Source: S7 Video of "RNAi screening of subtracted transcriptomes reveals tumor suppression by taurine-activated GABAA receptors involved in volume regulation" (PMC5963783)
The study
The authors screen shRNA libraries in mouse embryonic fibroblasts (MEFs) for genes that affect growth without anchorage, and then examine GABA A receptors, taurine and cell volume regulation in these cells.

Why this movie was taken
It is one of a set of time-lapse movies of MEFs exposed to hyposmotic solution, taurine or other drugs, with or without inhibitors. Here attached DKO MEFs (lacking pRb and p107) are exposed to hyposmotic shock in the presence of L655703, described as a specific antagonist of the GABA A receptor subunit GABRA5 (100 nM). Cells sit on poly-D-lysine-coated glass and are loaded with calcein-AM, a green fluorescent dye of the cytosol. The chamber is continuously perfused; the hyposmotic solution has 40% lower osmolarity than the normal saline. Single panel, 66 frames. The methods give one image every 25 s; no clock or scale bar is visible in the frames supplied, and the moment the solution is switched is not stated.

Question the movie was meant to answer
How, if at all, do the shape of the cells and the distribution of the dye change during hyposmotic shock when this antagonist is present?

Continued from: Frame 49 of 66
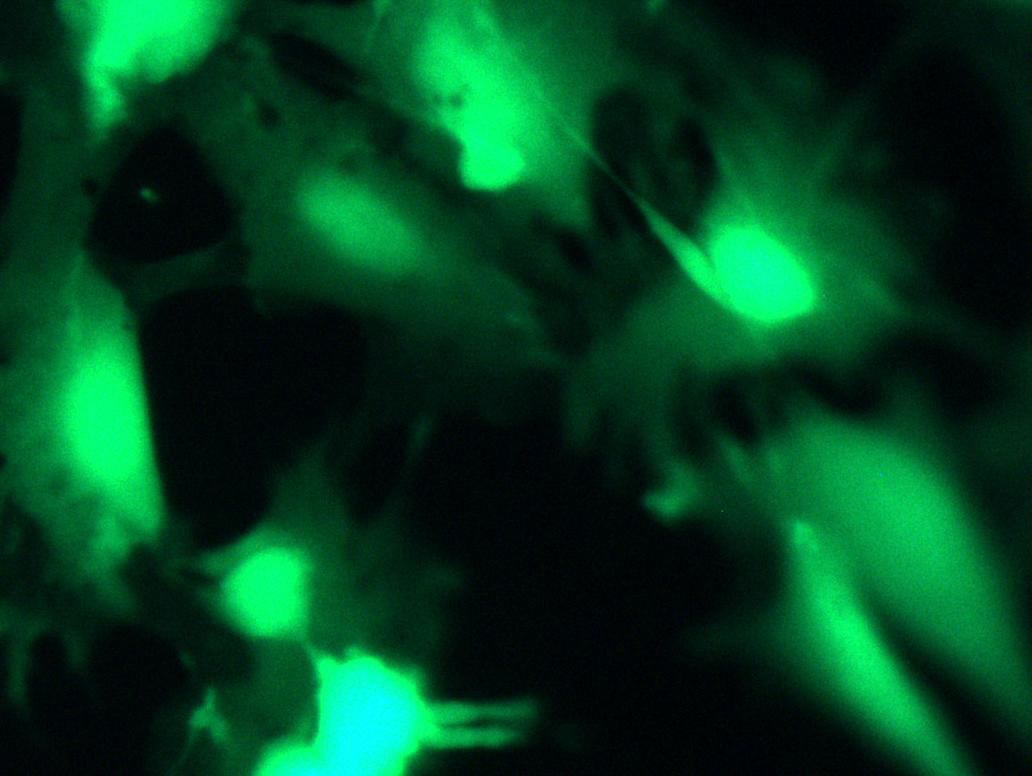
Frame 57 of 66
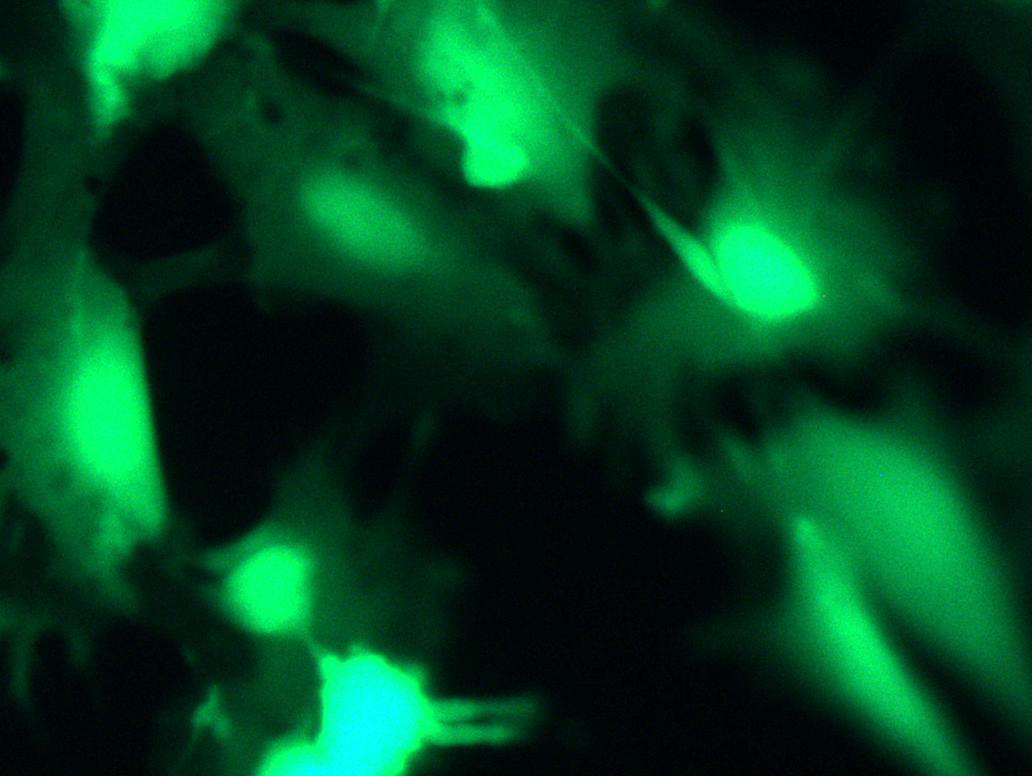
The fibroblasts still show no clear net swelling after another 200 s, about 23 min in total. The small round-bodied cell keeps its flat side, inward-curving lamella and tether, and the cleft between the elongated cells stays open. Adhesion and cortical tension therefore still hold the footprint against any rise in internal pressure.

The stellate cell's core separates more clearly from the spindle process alongside it, and the upper cell's knob has a crisper neck. Neither body expands or shrinks measurably, while the lamellar fingers stay soft, so a focus plane higher in the cells explains this better than a volume change. Calcein is retained without general dimming.

With under 4 min left, my early pre-switch baseline now looks unlikely to cover the whole record. The cells have probably met hyposmotic solution and either swelled mainly upward or shed osmolytes fast enough to limit swelling. Whether GABRA5 block dampened the response still needs the switch time and an untreated comparison.

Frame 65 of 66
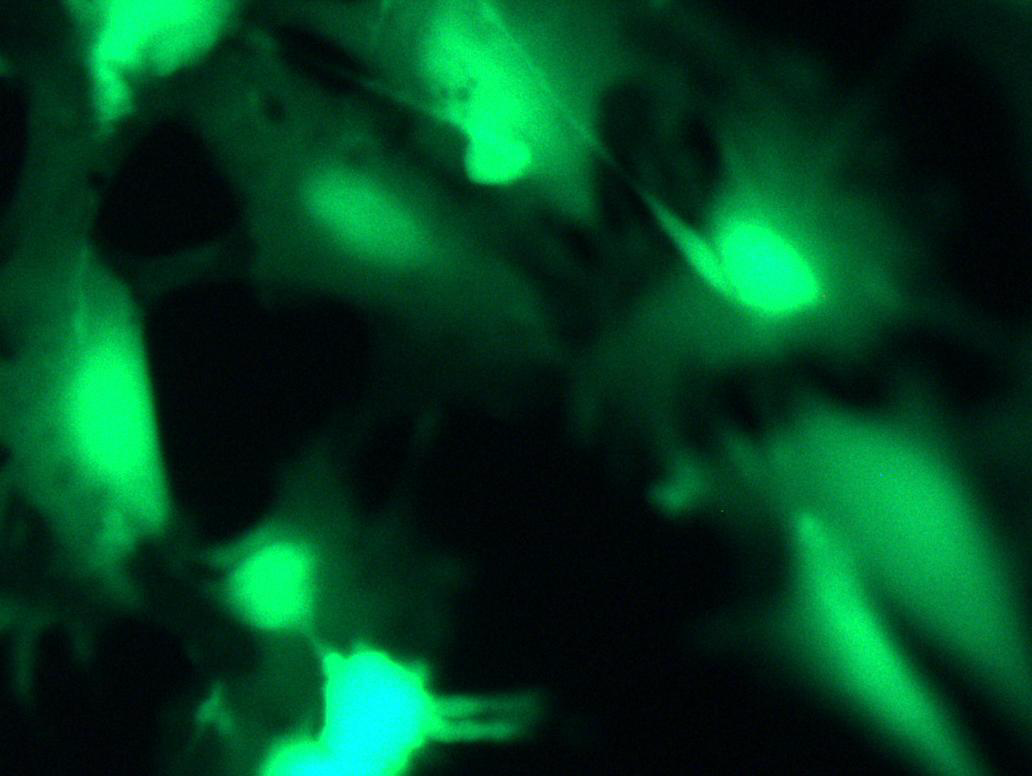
The fibroblasts end much as they began, with no resolvable swelling or shrinkage over these last 200 s, about 27 min into the record. The small round-bodied cell keeps its flat side, curved lamella and tether, and the cleft between the elongated cells stays open, so adhesion and cortical tension still hold the footprint. The upper cell's knob neither grows nor pinches off. Calcein remains in bodies and lamellae, showing that the membranes stay intact; the stellate and small round-bodied cells dim by 2 to 3% while most others hold, too little to separate from focus.

Taken together, these cells show no blebbing, rounding, retraction or redistribution of dye that clearly exceeds focus effects. In the study's companion recording of DKO MEFs shocked without L655703, spherical dye-filled blebs swell from thin processes and cell edges, and several cells then lose most of their calcein, all within 35 frames. None of the processes, tethers or lamellar fingers here does this in almost twice as many frames. The contrast fits GABRA5 activity promoting blebbing and dye loss under shock, with the antagonist suppressing them. That remains an inference from one field each, because the switch time is not shown in either record and height is unresolved.

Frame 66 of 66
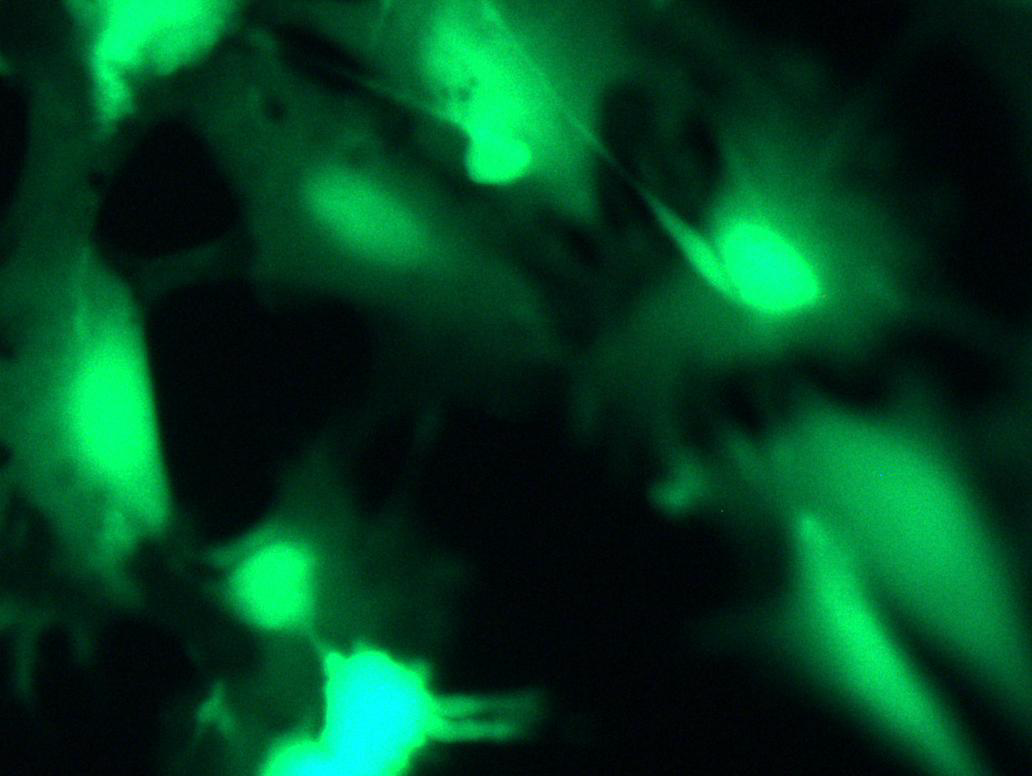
The fibroblasts hold the same volume and attachments over this last 25 s, so the record closes without a late swelling or shrinking response. The small round-bodied cell keeps its flat side and its tether to the brightest neighbour, and its lamella still curves inward under cortical tension. The stellate cell's core and the spindle process beside it stand out slightly more, but neither changes size, so a small focus change is enough to explain it. Calcein stays inside the cells, so their membranes remain tight.

One step this short adds little, but it does not alter the conclusion: these DKO cells show no clear change in shape or dye distribution while the antagonist is present, whereas the companion recording without it shows blebbing and heavy dye loss. The antagonist has therefore probably suppressed that response. How it did so is open: the cells may have swelled less, swelled in height without blebbing, or resisted membrane failure.

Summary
Calcein, retained by intact membranes, reports where the cytosol lies and how thick it is. A fall in outside osmolarity should drive water in, and mammalian cells, fibroblasts included, counter this by releasing KCl and organic osmolytes such as taurine (PMC3298736). Taurine can in turn open GABA A receptors, which are chloride channels (PMC3640040). Adhesion and cortical tension meanwhile resist rounding.

Over about 27 min, these DKO cells kept their outlines and attachments within what the view can resolve. In the first 2.5 min, the upper cell's knob became more sharply necked while basal fibres blurred; the knob did not enlarge afterwards, and the basal fibres sharpened again in a single step at frame 34, so focus explains this best. The concave lamella, flat-sided small cell, tether and cleft between elongated cells persisted throughout. The cell bodies dimmed by roughly 11 to 20%, much of it in steps shared by all cells at frames 33, 39 and 45, which points to illumination or detection plus slow bleaching rather than dye loss. No cell visibly blebbed, burst, detached or rounded up.

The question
With L655703 present, the cells show no clear sustained change in outline or dye distribution (frames 1, 24, 49 and 66). The study's recording of DKO MEFs shocked without the antagonist looks very different. Small spherical dye-filled blebs appear on thin processes from frame 16, about 6 min in if the interval is also 25 s, and enlarge and multiply over the next 4 to 6 min. Several cells lose most of their calcein by its last frames, 33 to 35. Nothing like this happens here in 66 frames.

The contrast suggests that blocking GABRA5 suppresses the blebbing and membrane failure that follow hyposmotic shock. Taurine treatment alone also ends in blebs and dye loss in another recording of the set, and not when L655703 is added, which agrees. One plausible chain, not seen directly, is that taurine released or added outside opens GABRA5 receptors and so disturbs chloride and water balance.

Limits remain. There is one field per condition, the switch time is unknown, and calcein brightness in widefield could miss upward swelling, since a taller cell with more dilute dye can look equally bright. The movie therefore shows absence of blebbing and dye loss, not absence of swelling. L-655,708, presumably the same compound, is elsewhere classed as a negative allosteric modulator (PMC6689210), so block of the receptor may be partial.

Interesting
1. The upper cell carries a knob throughout the record, clearly necked from frame 7. Blebs elsewhere expand for 10 to 30 s and retract over 1 to 2 min (PMC4632591), and those in the unblocked recording keep growing, so this static knob is unlikely to be an active bleb. A thin fibre reaches its neck from the side (frames 24, 33 and 66), so it may be a raised lobe or part of an overlying process. Confidence in its persistence is high, in its identity low. Confocal stacks with membrane and actin markers would distinguish these.

2. The stellate, small round-bodied and spindle cells dim by about 18 to 20%, against 11 to 17% in the upper, elongated and dimmest cells (frames 3 to 66). They may lie at a height more affected by the focus drift, bleach faster, or be slightly diluted. Confidence in a physiological difference is low. Ratioing calcein to a volume-insensitive dye in confocal stacks, with unshocked controls, would test this.

3. A long, straight fibre runs from the spindle process beside the stellate cell toward the upper cell and is clear while basal lamellae are blurred (frames 24 and 66). It is probably suspended above the glass, perhaps as a retraction fibre or an intercellular bridge. It forms no beads or blebs, whereas thin processes are where blebs start in the unblocked recording. Confidence is moderate for suspension, low for continuity. Actin imaging and calcein photobleaching on one side would test whether cytosol is shared.

